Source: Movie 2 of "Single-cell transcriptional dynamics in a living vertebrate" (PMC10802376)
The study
The authors set up MS2-MCP labelling of nascent mRNA in living zebrafish embryos, with light sheet microscopy and image analysis, to measure transcription of the segmentation clock gene her1 in single cells during somite formation.

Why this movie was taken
It displays the nuclear segmentation and tracking used to link her1 signals to cells. It is a 3D rendering of nuclei in the posterior of one embryo; the imaged region covers somites, presomitic mesoderm and tailbud. Nuclei were marked with h2b-mScarlet, in embryos that, in these experiments, also carried her1-MS2 and MCP-mNeonGreen. Colours are false: each is the label the tracking algorithm gave that nucleus, not gene expression or cell type. Skin nuclei were removed computationally. Single panel, opening with a text title card. Stacks were taken every 1 min at 28 °C; about 10% of time points were lost and removed. Clock in minutes, reading 140 min in the last frame; scale bar 100 µm. The exact stage and orientation are not stated for this movie.

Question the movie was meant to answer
How consistently does the algorithm follow individual nuclei over time as the tissue moves and changes shape?

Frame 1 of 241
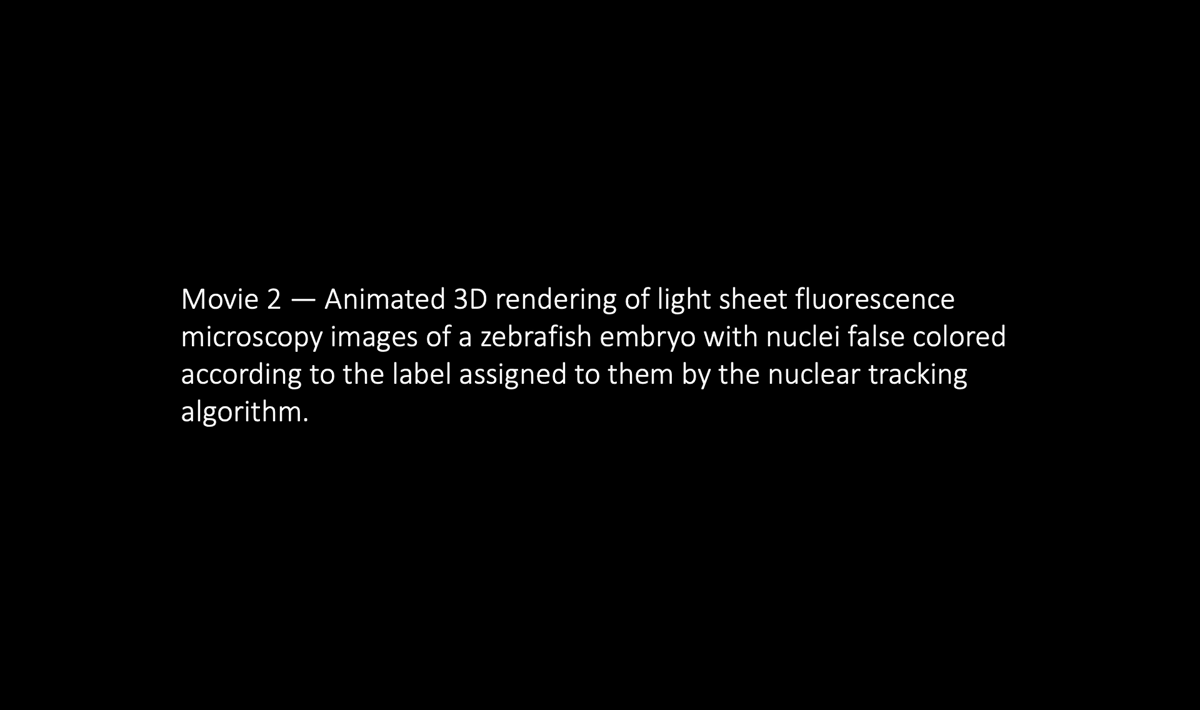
The system is the posterior end of a zebrafish embryo during segmentation, where the tailbud supplies progenitors to the presomitic mesoderm (PSM) and the anterior PSM buds off somites, known from other work to form roughly every 30 min at 28 °C. Each PSM cell carries a clock in which Her1 and Her7 proteins repress their own genes after a delay. Delta-Notch signalling keeps neighbouring cells in phase, and oscillations slow and stop as cells approach the forming somite.

The cells do not stay put while they oscillate: from other work, tailbud cells mix and exchange neighbours, whereas cells further anterior become more ordered and epithelialise at somite borders. Reading one cell's her1 bursts, reported by MCP-mNeonGreen bound to MS2 repeats in nascent RNA, therefore requires following the same nucleus through mixing, axis elongation and division. Here h2b-mScarlet marks chromatin, giving the tracker its nuclei; the assigned label reports identity only, so this movie tests tracking rather than transcription.

No tissue is visible yet. The frame holds only the title card, so the embryo's starting state, including its somite number and orientation, cannot be judged until the first rendered nuclei appear.

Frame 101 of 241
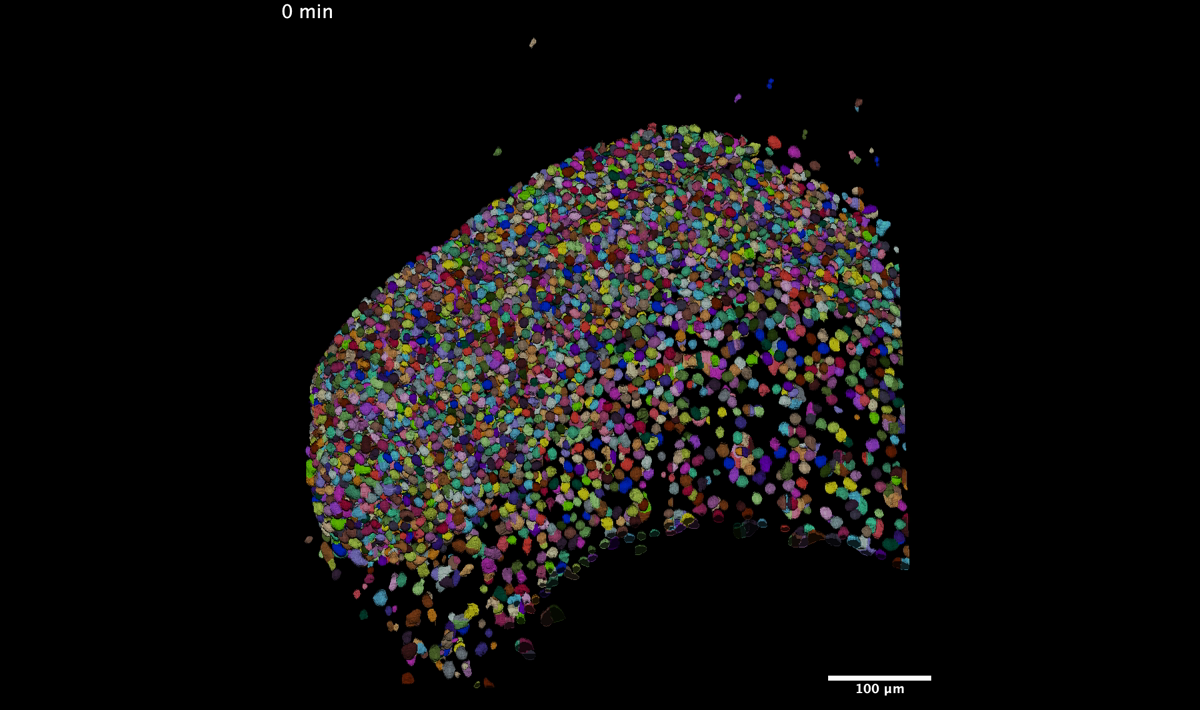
The embryo's posterior body is now visible at 0 min as a thick mass of closely packed cells, wrapped around what is probably the yolk, which would fill the concave, nucleus-free side. The rounded, dense end is probably the tailbud, with PSM and neural tissue continuing from it, and the straight cut opposite it probably marks where imaging stops toward the trunk. Nuclei thin out toward the yolk side; these may be lateral or ventral mesoderm cells or skin cells that escaped removal. The larger nuclei along the concave edge could belong to the yolk syncytial layer. Somite borders cannot be made out.

Most nuclei are roughly 10 µm across and almost touch, so a cell moving by about one nuclear width between stacks could be mistaken for its neighbour. Adjacent nuclei mostly carry distinct labels, showing that segmentation separates most of them, but a single time point says nothing yet about motion or tracking.

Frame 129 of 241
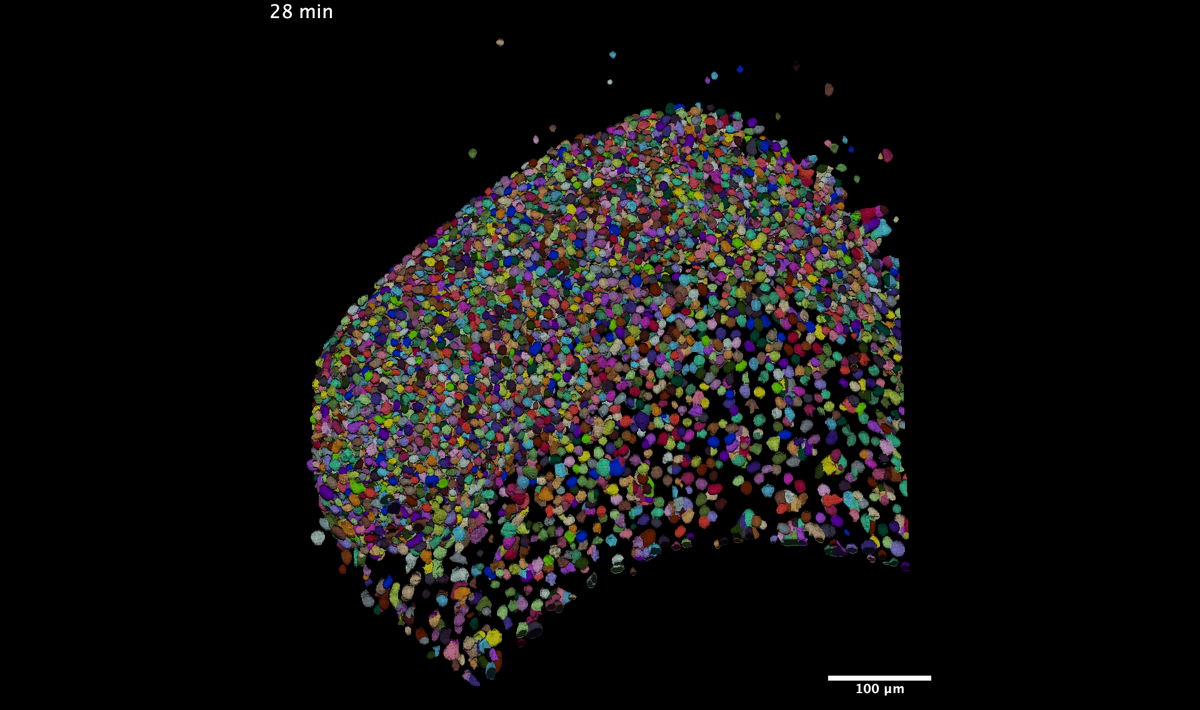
The posterior body reshapes by internal flow while staying one cohesive mass. Packed cells along the outer, presumably dorsal, side of the tailbud stream toward its tip by roughly 15-25 µm in 28 min, whereas those in its middle hardly move or shift slightly the other way. Axial tissue moves about 15 µm outward, and yolk-side cells move 25-35 µm outward, swinging trunkward below the tailbud; the rounded end itself does not advance. In other work, dorsal tailbud cells move posteriorly, then turn ventrally into the progenitor zone that feeds the PSM (PMC11845790), which would fit. A rigid turn of the embryo would instead move the distant trunk most.

Several isolated nuclei outside the body, probably residual skin cells, keep their labels while moving together at about 1 µm/min. Tracking is also testable in the dense tissue: at least about four in five exposed nuclei there reappear a minute later, close by, with the same label colour, far above chance. I cannot identify divisions.

Oversized blocks near the cut end are probably merged segmentations. Some multi-label clumps that recur among the sparse cells are real giant nuclei, probably yolk syncytial, cut into several labels. From other work, 28 min is roughly one somite cycle, yet no new border is discernible.

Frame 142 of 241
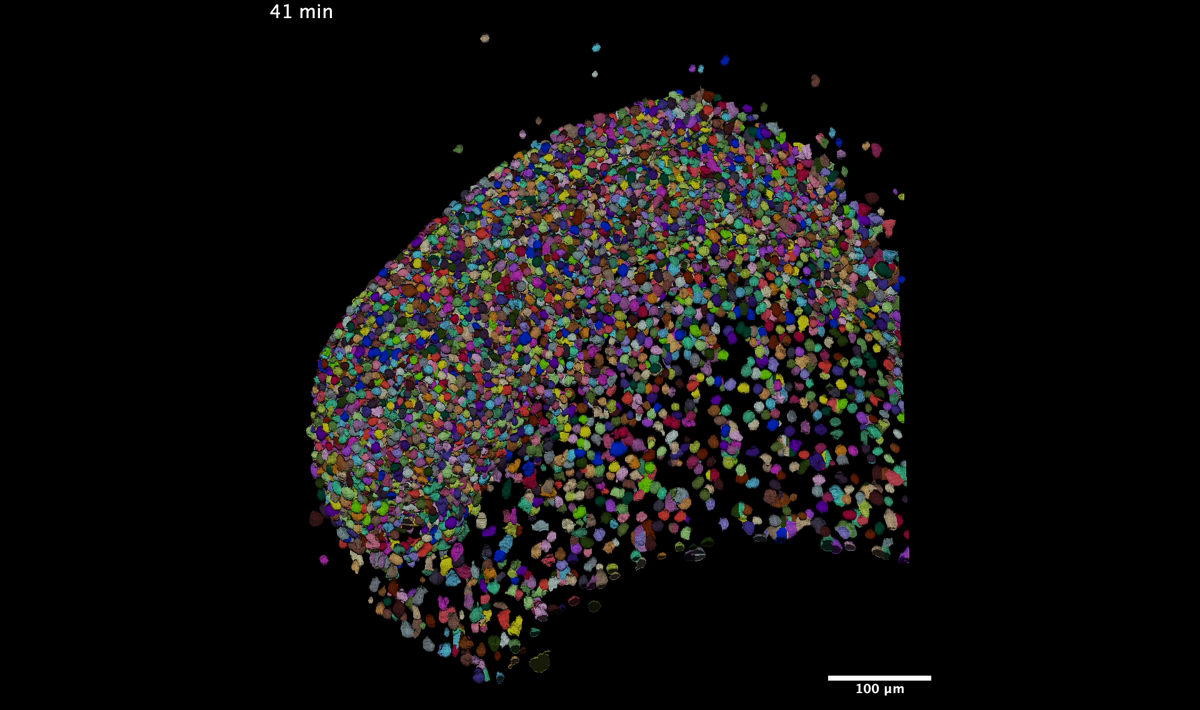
The tailbud and adjoining axial tissue are probably consolidating into a more distinct structure as the body lengthens around the yolk. The yolk-side margin of the dense mass draws away from the sparse cells, deepening the notch beneath the tailbud, though the tip barely advances. Outer-side tailbud cells keep streaming about 15 µm toward the tip past an almost stationary core, so cells are being supplied to the tailbud without yet lengthening it. Cell convergence or the start of tail outgrowth could deepen the notch; drift or a rigid turn would not shear rim against core, though a changing view of overlapping tissue could exaggerate the notch.

Isolated outer cells keep their labels while moving about 15 µm tailward in 13 min, the same pace as before. A recurring multi-label clump among the sparse cells shifts only about 5 µm, so motion differs across the embryo. This clump coincides with one giant, lobed nucleus in the raw nuclear signal of the same embryo, so it is probably a yolk syncytial nucleus divided by the segmentation, not fragmented chromatin from a dying cell.

A large, faint object appears at the yolk margin by 34 min and persists, perhaps a yolk syncytial nucleus entering the rendered volume. In the crowded tailbud, more than four in five exposed nuclei keep their label colour from one minute to the next, though fewer can be followed without a break across the whole interval.

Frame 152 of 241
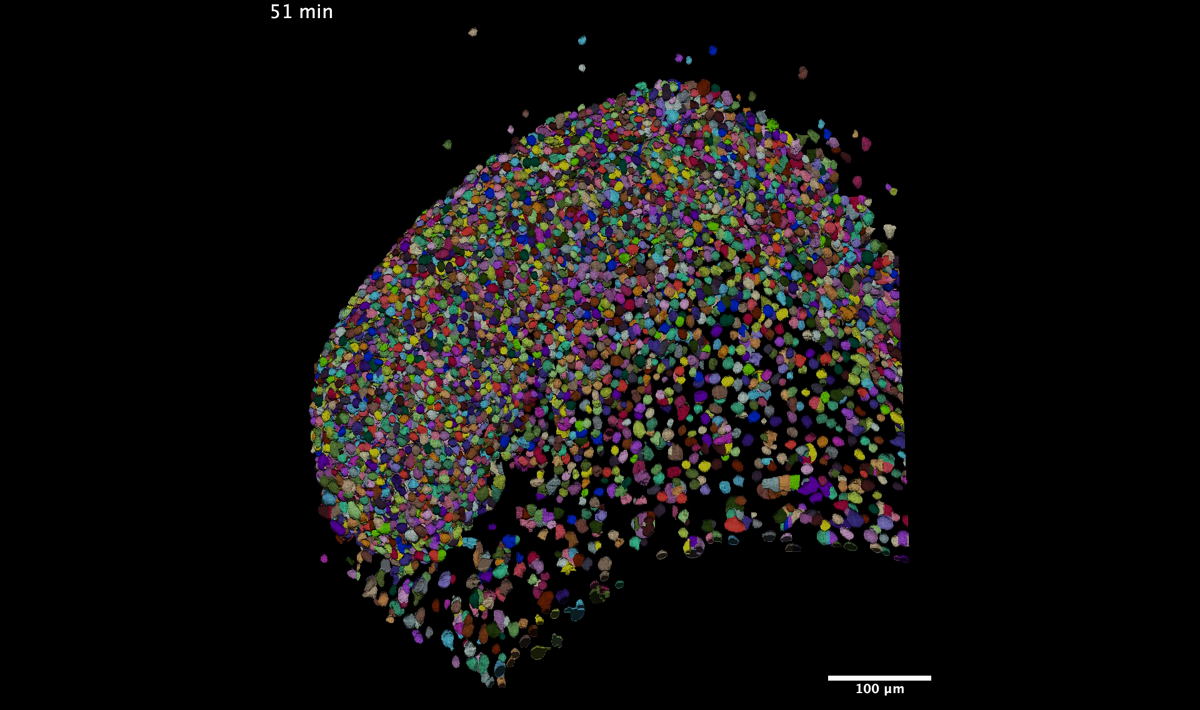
The tailbud keeps separating from the sparse cells over the yolk. By 46 min a nucleus-free cleft has opened along its inner edge, and it persists to 51 min; the raw nuclear signal of the same embryo is dark there too, which makes a real tissue rearrangement more likely than a passing overlap or missed nuclei. Tail outgrowth or tightening of the tailbud mesoderm could produce it, although the tip advances only a few µm while outer-side cells stream about 14 µm toward it. Nearer the trunk, nuclei fill a patch that was almost empty, so cells are probably spreading or turning into view there.

Isolated outer cells move about 14 µm tailward in 10 min, slightly faster than before, and keep their labels. A recurring multi-label clump nearer the yolk moves only a few µm, so the uneven motion continues.

Between 44 and 46 min a labelled block roughly 40 µm long builds up near the yolk, then persists with changing labels that meet at straight borders. The tissue itself does not change: an oval nucleus roughly 20 µm long, probably yolk syncytial, lies there in the raw signal before and after. The segmentation has probably joined it to neighbours and then cut the result into pieces.

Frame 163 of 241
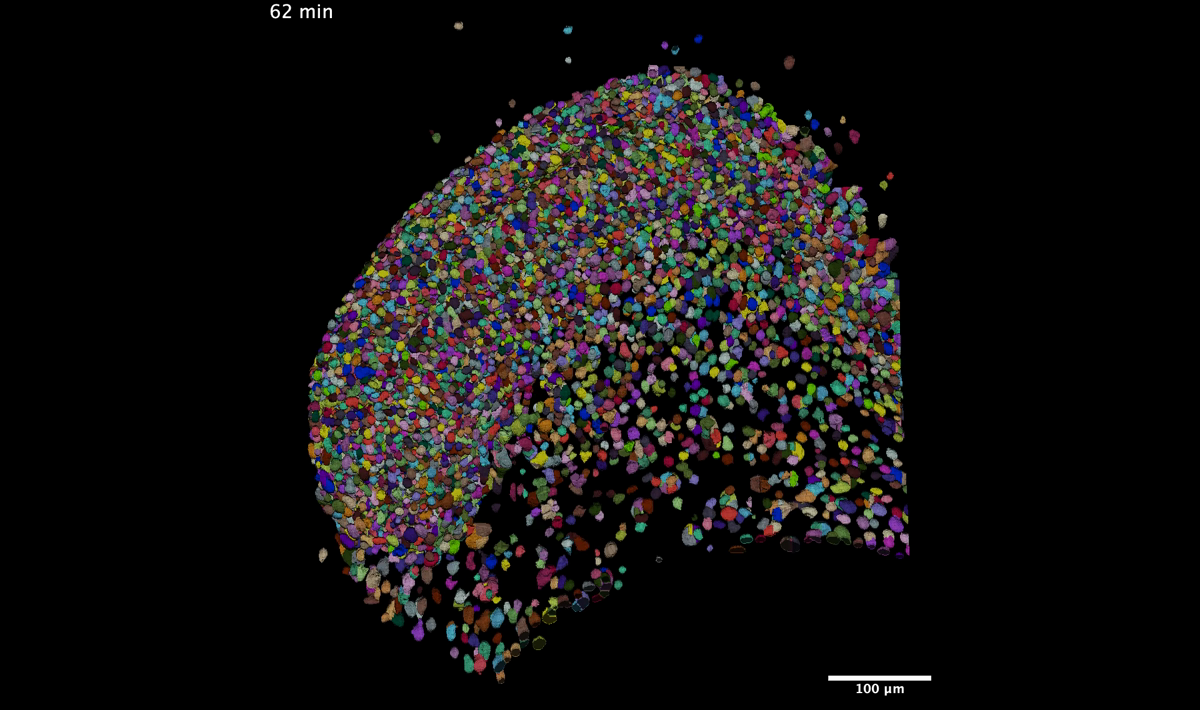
The tissue between the tailbud and the yolk keeps reorganising. The cleft under the tailbud lengthens toward the trunk into a nucleus-poor zone dotted with scattered cells, leaving the trailing yolk-side cells more isolated. Gaps also open among the sparse nuclei below the dense axial tissue, so those cells are probably spreading over the yolk or being drawn into the body. Because the gaps grow gradually over 11 min, brief segmentation dropout is unlikely, though a turning view could contribute.

The body's outer margin shifts roughly 15 µm outward, while the tailbud tip advances only a few µm. Isolated outer cells move about 15 µm tailward and keep their labels. The clump near the yolk, which I described as moving only a few µm, now shifts about 13 µm, mostly outward. Outer-side tailbud cells slip about 12 µm toward the tip while the tailbud core stays put. No single drift or in-plane turn gives all these motions, so the body is deforming, as expected if the axis elongates along a curve.

Large yolk-edge objects still change labels, so the tracker is less reliable there. No somite border or division can be identified.

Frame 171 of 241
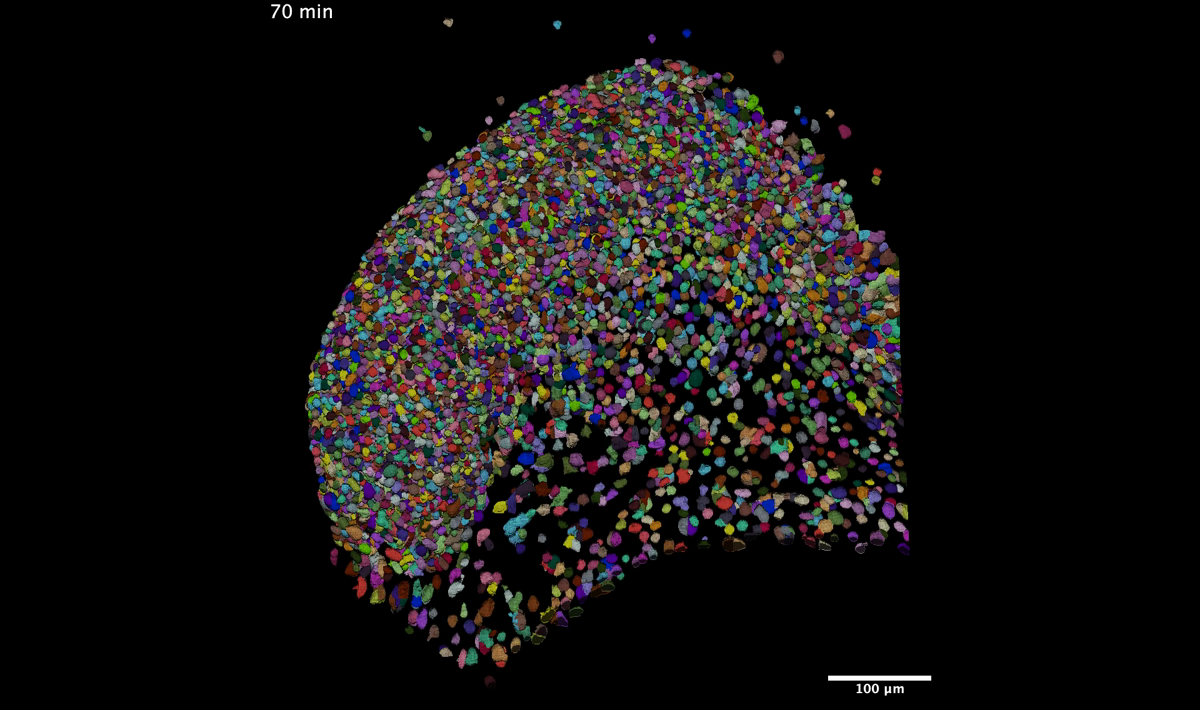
The tailbud separates further from the cells spread over the yolk. The cleft along its inner edge extends trunkward and its borders become sharper, while the nuclei in the zone between axial tissue and yolk become more widely spaced. These cells could be spreading, or some could be joining the axial tissue; an internal structure such as Kupffer's vesicle or a fluid-filled space is another possibility, but nuclei alone cannot show it. The dense tailbud tip advances by about 10 µm at most, so there is still little outgrowth.

Along the yolk margin, a gap between two groups of cells fills with a thin row of nuclei. Cells have probably shifted tailward, or a turning embryo has brought them into view.

Most isolated outer cells keep their labels over about 12 µm of tailward movement, but one is lost between 63 and 65 min, perhaps filtered out or missed. An irregular object about 30 µm long beneath the tailbud keeps one label from about 66 min, so stable identity does not guarantee a single, correctly segmented nucleus.

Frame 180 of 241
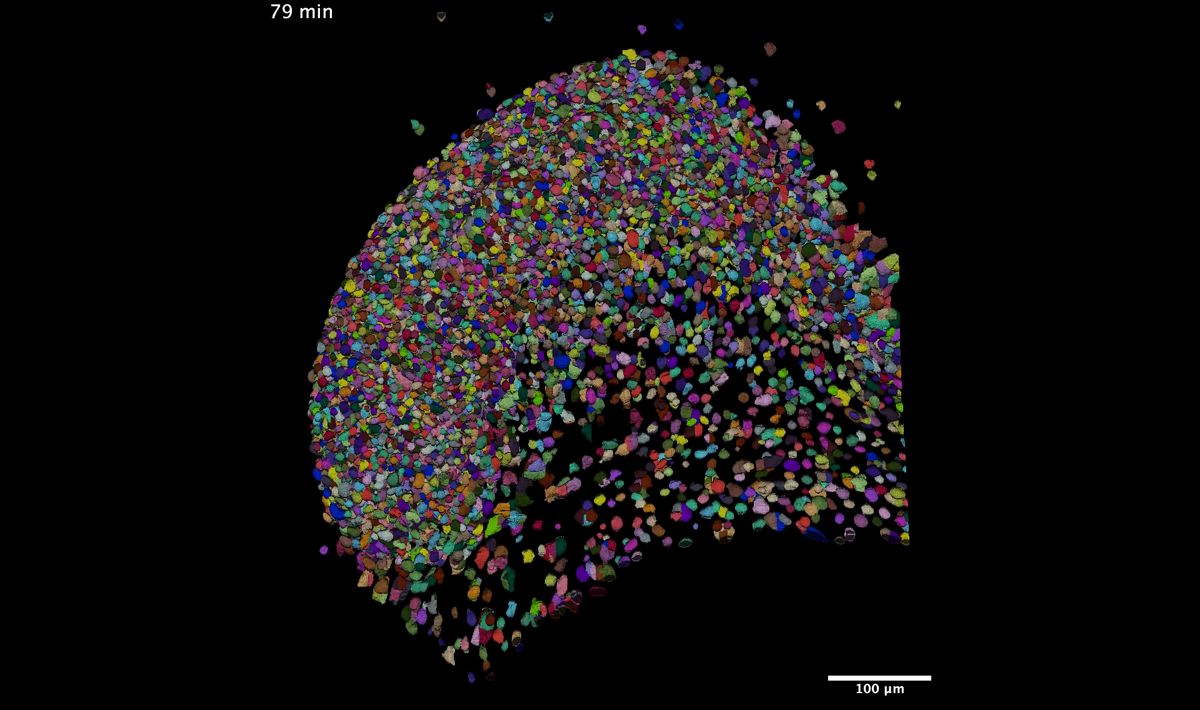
Axial cells slide tailward past the cells lying over the yolk, while the cleft beneath the tailbud deepens toward the trunk. A nucleus near the axial tissue moves about 10-15 µm tailward and outward in 9 min. One in the yolk-side layer shifts mainly outward, and another beside the cleft moves outward and slightly trunkward. The first and third end up roughly 10-15 µm closer, which rigid drift or in-plane rotation would not produce. Local tissue deformation probably contributes, though a turn in depth could also shorten that projected distance. The tailbud tip still hardly advances.

The axial nucleus keeps its label even among close neighbours, as do most isolated outer cells. The cleft-side nucleus seems to keep its label until 78 min, then loses it. The irregular object beneath the tailbud no longer appears as one body by 72 min, and smaller, differently labelled nuclei occupy its place, so it was probably a merged segmentation. Straight-edged blocks appear briefly by the cleft at 72-73 min, and oversized ones persist at the cut end; both probably reflect segmentation errors.

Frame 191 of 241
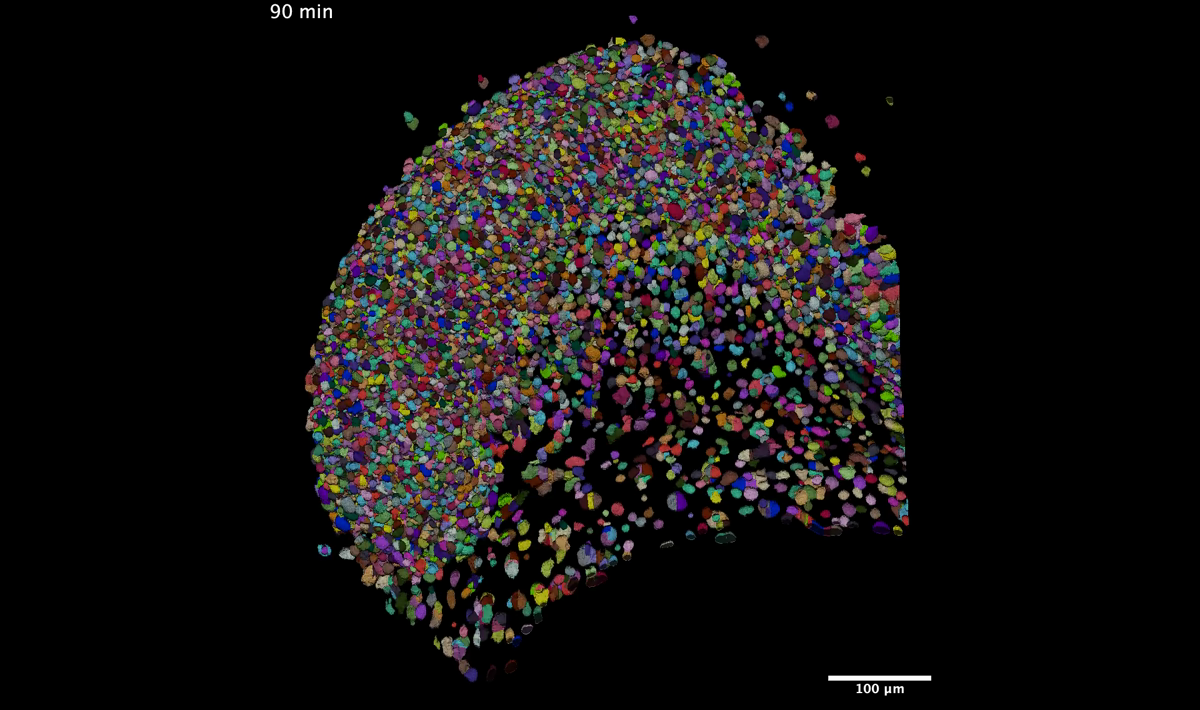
The cells between the axial tissue and yolk become more widely spaced, while the axial tissue and yolk-side layer shift outward. The cleft now merges into a broader nucleus-poor zone reaching into the tissue above it, and scattered cells remain inside it rather than clearing away. These cells are probably spreading or joining denser tissue. The outer margin and trunk-end yolk margin both move roughly 10-20 µm outward, so embryo drift may contribute, but the tailbud does not share the shift: its core stays in place while its outer-side cells slip about 10 µm toward the tip. The tailbud therefore remains a turning region through which cells flow, and its nearly stationary tip is weak evidence against elongation.

Most isolated outer cells still keep their labels but move only about 8-10 µm, slower than before. Three vanish by about 83 min beside the rendered boundary, so they more likely left the volume than died. A large, probably yolk syncytial nucleus is split in two: one half keeps its label while the other changes. A persistent track can therefore still represent only part of a nucleus.

